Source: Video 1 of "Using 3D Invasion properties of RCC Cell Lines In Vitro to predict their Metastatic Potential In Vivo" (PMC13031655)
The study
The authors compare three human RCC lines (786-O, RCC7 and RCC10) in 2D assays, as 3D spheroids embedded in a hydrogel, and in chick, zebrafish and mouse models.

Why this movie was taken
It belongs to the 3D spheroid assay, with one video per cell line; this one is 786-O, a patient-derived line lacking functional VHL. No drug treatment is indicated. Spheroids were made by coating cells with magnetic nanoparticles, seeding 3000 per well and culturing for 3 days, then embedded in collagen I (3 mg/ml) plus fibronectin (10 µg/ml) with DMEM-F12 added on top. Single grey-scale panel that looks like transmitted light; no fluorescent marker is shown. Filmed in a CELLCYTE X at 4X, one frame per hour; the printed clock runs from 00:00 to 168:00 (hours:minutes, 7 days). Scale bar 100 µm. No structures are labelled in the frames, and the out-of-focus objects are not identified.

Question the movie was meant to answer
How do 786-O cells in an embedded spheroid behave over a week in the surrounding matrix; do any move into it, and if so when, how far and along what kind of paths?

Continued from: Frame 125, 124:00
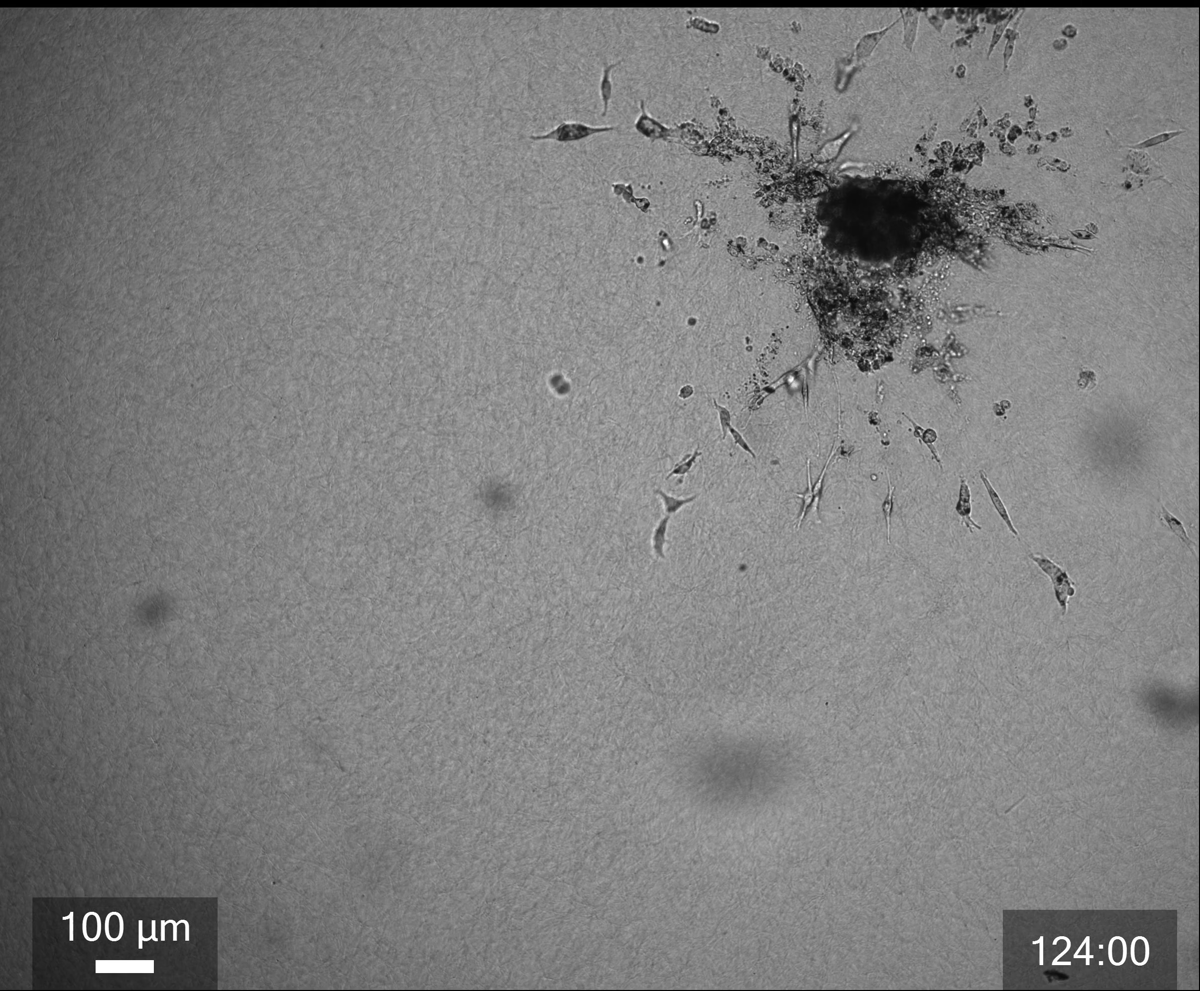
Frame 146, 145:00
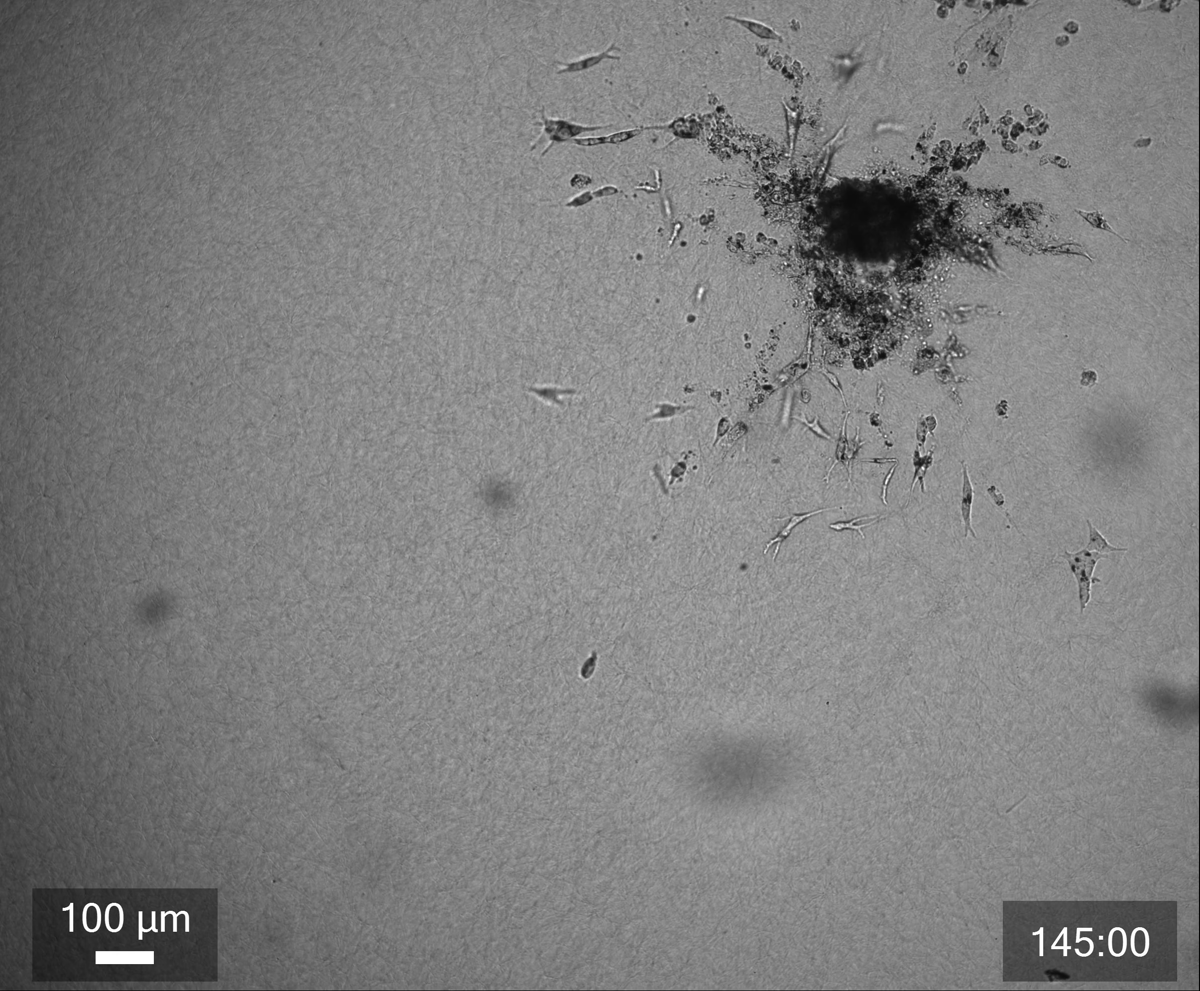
The 786-O cells now spread mainly through a few lone migrants, while others divide, regroup or stall. On the lower left, two touching cells stretch into one long line by 131:00. The front cell then runs free, covering about 250 µm (near 12 µm/h) and ending over 800 µm from the core; its partner stays behind as a faint, motionless, out-of-focus form. The front cell is compact at 145:00, so it may be pausing.

The two-lobed cell becomes two end-to-end spindles by 125:00, confirming division within about two hours of rounding. The sisters stretch a thread between them and part by 135:00: one stays near the site while the other moves about 120 µm, partly back toward the spheroid, so headings are not fixed outward.

The upper-left strand repairs itself: its leader rounds and waits, a cell extends from the stalk, and a connected chain exists by 142:00.

The underside file gains almost no ground, though its front becomes two branched cells by 145:00, and a spindle behind it is replaced by a beaded remnant at 133:00, suggesting death. Closer in, fresh spindles emerge beneath the granular lobe, some turning crosswise, possibly along fibres. The dense core is unchanged.

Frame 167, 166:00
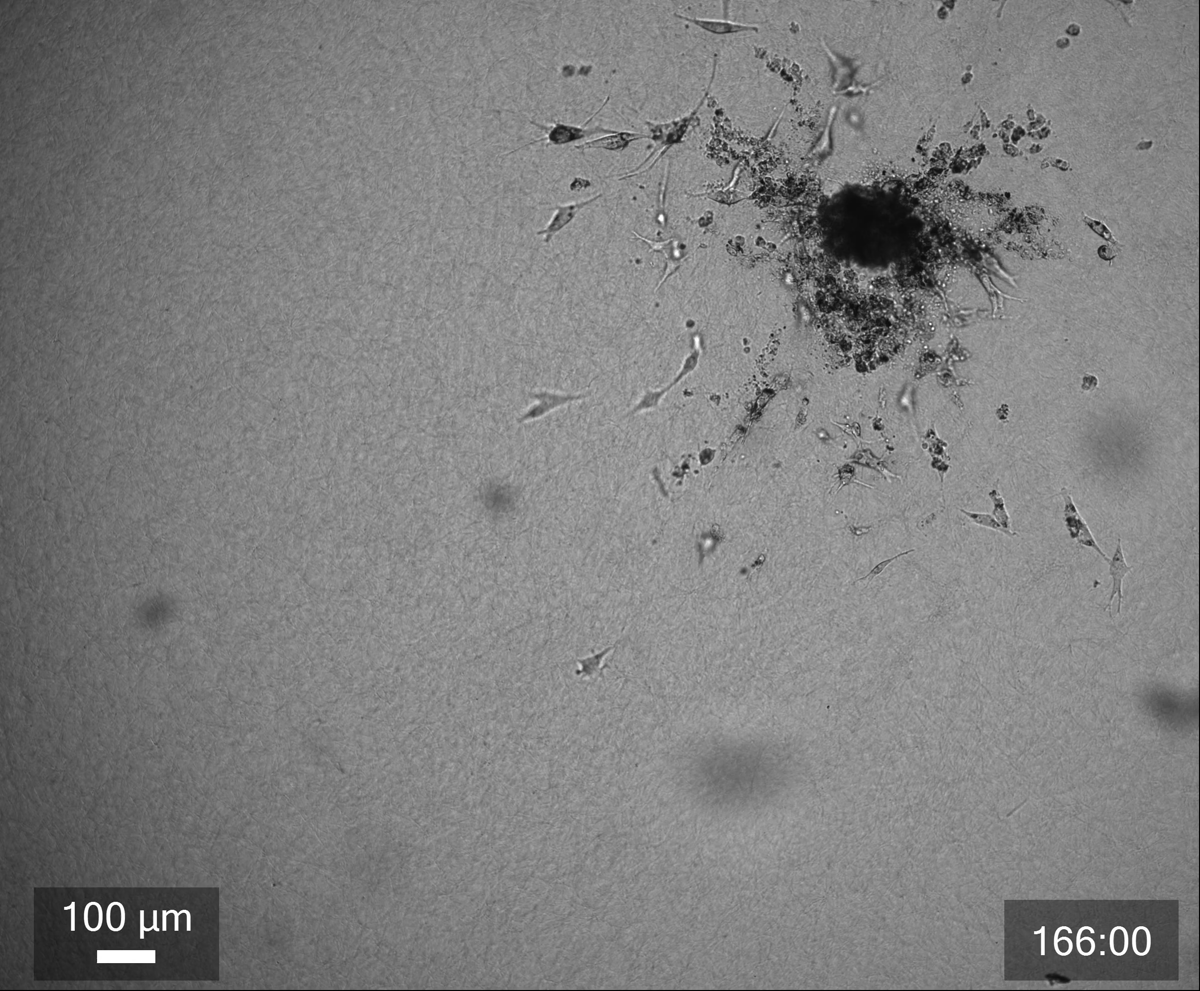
The 786-O cells are now multiplying and remodelling within the invaded zone more than enlarging it. Both sisters born on the lower left near 124:00-125:00 divide again: one rounds at 149:00 and is two cells at 150:00, and the other shows two bodies by 151:00. That gives a cell cycle of about 25-27 h for these two migrants, so cells that have left the spheroid can keep proliferating in the collagen.

The farthest migrant, over 800 µm from the core, branches by 148:00 and re-spreads repeatedly but holds its position, perhaps because its protrusions pull without one front winning. The upper-left leader likewise sends out fine processes from 152:00 to 156:00 without advancing, while the granular cell at the stalk end spreads into a large branched cell.

Motility is not exhausted. An out-of-focus cell from beneath the granular lobe appears to travel about 250 µm outward, near 13 µm/h, and new spindles emerge above the core and on its lower right flank. The leading underside pair ends linked end to end.

Losses occur too: one underside spindle leaves a beaded trace, and two linked cells on the upper left become small round bodies by 161:00 that have not re-spread by 166:00, favouring death. The dense core, about 195 by 145 µm, is essentially unchanged.

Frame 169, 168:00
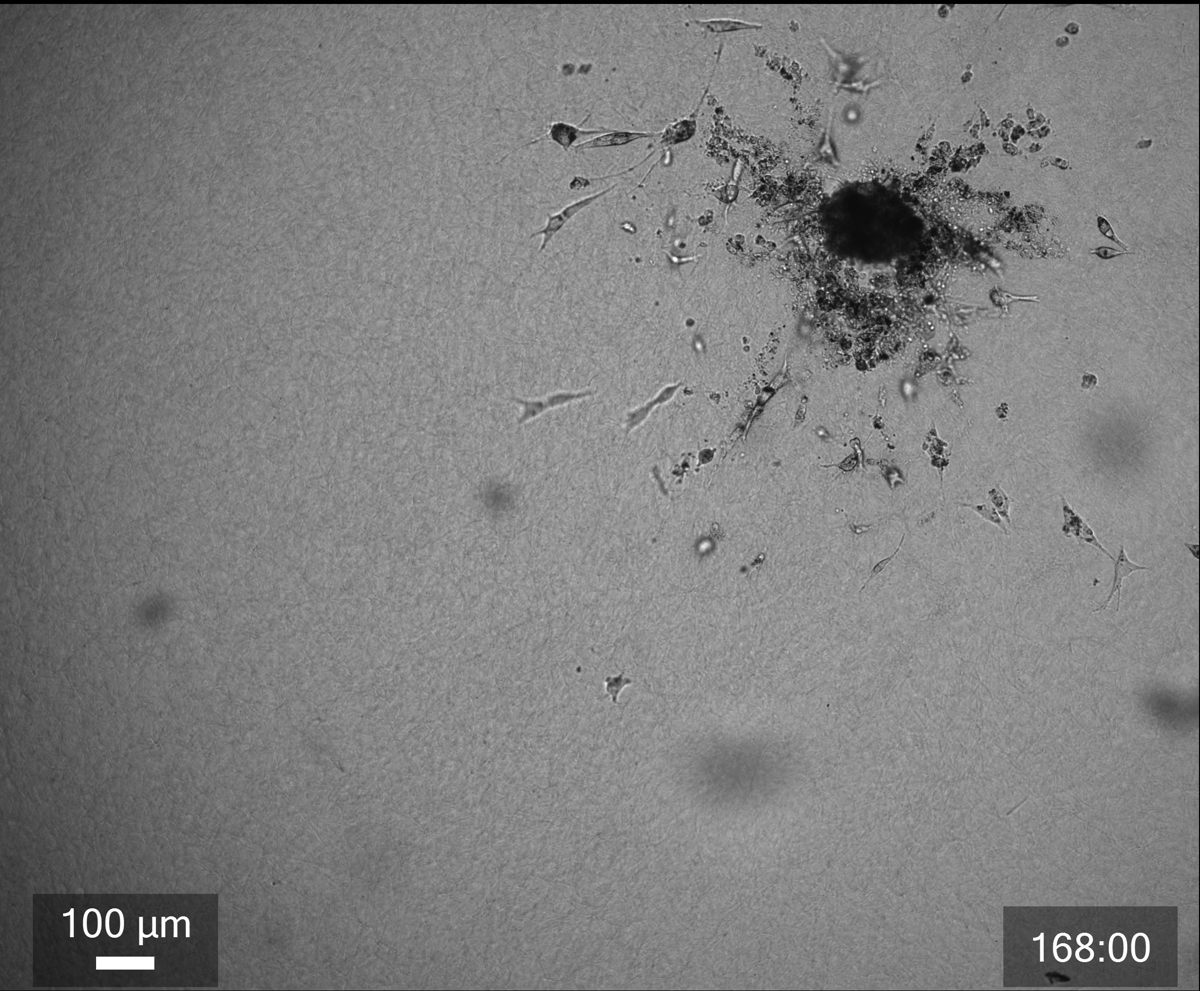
The 786-O cells are still motile at the end of the week, mostly by releasing and re-gripping the matrix rather than pushing the invaded zone outward. The farthest migrant ends its long stall: it withdraws its process toward the spheroid and moves about 60 µm in 2 h, almost entirely sideways, so it ends still about 840 µm from the core's edge. A dark granule stays where its rear had been, perhaps a shed cell fragment or nanoparticles.

The large branched cell at the upper-left stalk gathers its body into a compact form while keeping a long thread toward a spindle above and fine processes below; the leader also rounds without advancing. Beneath the core, branched cells shorten too. On the lower right flank, a branched process that had been feeling into the gel contracts into a compact cell with a single outward process, so cells may still be leaving the core region. A rounded cell right of the core re-spreads into a spindle without visible daughters, again favouring brief loss of grip.

The core is unchanged. Over the week, cells probed from about 16 h, invaded as strands from 28 h, then scattered into winding, reversible groups and single cells.

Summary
Invasion by 786-O cells is a balance between adhesion to neighbours and grip on collagen and fibronectin. Integrins, actomyosin and proteases probably drive it, but none is labelled. The spheroid first compacted, from about 235-250 µm across to 215-220 µm by 25:00, and surface cells extended and withdrew protrusions from about 16:00. From 9:00 to about 69:00 the surrounding gel was drawn toward it, by roughly 12 µm on one side and 40 µm on the other, probably by cell traction. From 28:00, wedges and prongs persisted; the first single cell left at 44:00 and apparently divided by 47:00. A strand reached 150 µm by 46:00 and about 300 µm by 59:00. Links then stretched and broke: one leading cluster separated around 62:00 and returned by 67:00. The top strand left the field by 72:00. From about 78:00 the gel eased slightly outward, and from about 90:00 strands split into files, small groups and single cells, which rejoined, turned, rounded, re-spread, divided or died. After 145:00 cells mostly rearranged and multiplied within the invaded zone. The dense core lost its lower part between about 66:00 and 87:00, leaving an oval of about 195 by 145 µm.

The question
Cells do move into the matrix. They probe from about 16:00, invade as attached strands from 28:00 (clear at 46:00), and scatter widely by 101:00 and 123:00. The farthest tracked migrant ends about 840 µm from the core's edge, a distance it had already reached by 145:00. Strands start roughly radial, but later paths wind, pause and reverse; persistent single cells average near 12 µm/h.

The movie answers this clearly for timing and general behaviour, but partly for distance and path. The top route leaves the field, cells change focus, and hourly frames blur identities. The paper's 786-O control movie for the inhibitor test also shows strands breaking into separate cells, with isolated cells beyond a strand by 30:00, so the pattern recurs but its timing varies. Neither movie links it to VHL loss.

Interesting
1. The gel moved inward before and during strand invasion, then stopped and eased back as strands broke up. Collective traction may need connected strands, although gel shrinkage may contribute. Confidence in the movement is high; in its cause, moderate. Test: beads in the gel, a cell-free gel, and a myosin inhibitor.

2. Migrants came back: a detached cluster (62:00-67:00), a slender cell beyond the right-hand prong (by 73:00), and later a daughter cell. Collagen tracks may work in both directions, or unseen links may have recoiled. I am confident of the returns, not their cause. Test: labelled membranes with collagen reflection imaging, plus MMP or cadherin inhibition.

3. One migrant divided at 124:00-125:00 and both daughters divided again at 149:00-151:00, a cycle of about 25-27 h, while other rounded cells re-spread without daughters or never re-spread. Division may add migrants outside the core. Confidence in this lineage is high; in its contribution, low. Test: labelled histone and cell-cycle reporters at 5-10 min intervals, with a proliferation block.

4. Granular material around the core and upper-left stalk stayed largely in place from 101:00 to 168:00. It may be dying or immobile cells, or shed nanoparticles. Confidence in persistence is high; in identity, low. Test: viability and caspase dyes, iron staining, and spheroids made without nanoparticles.

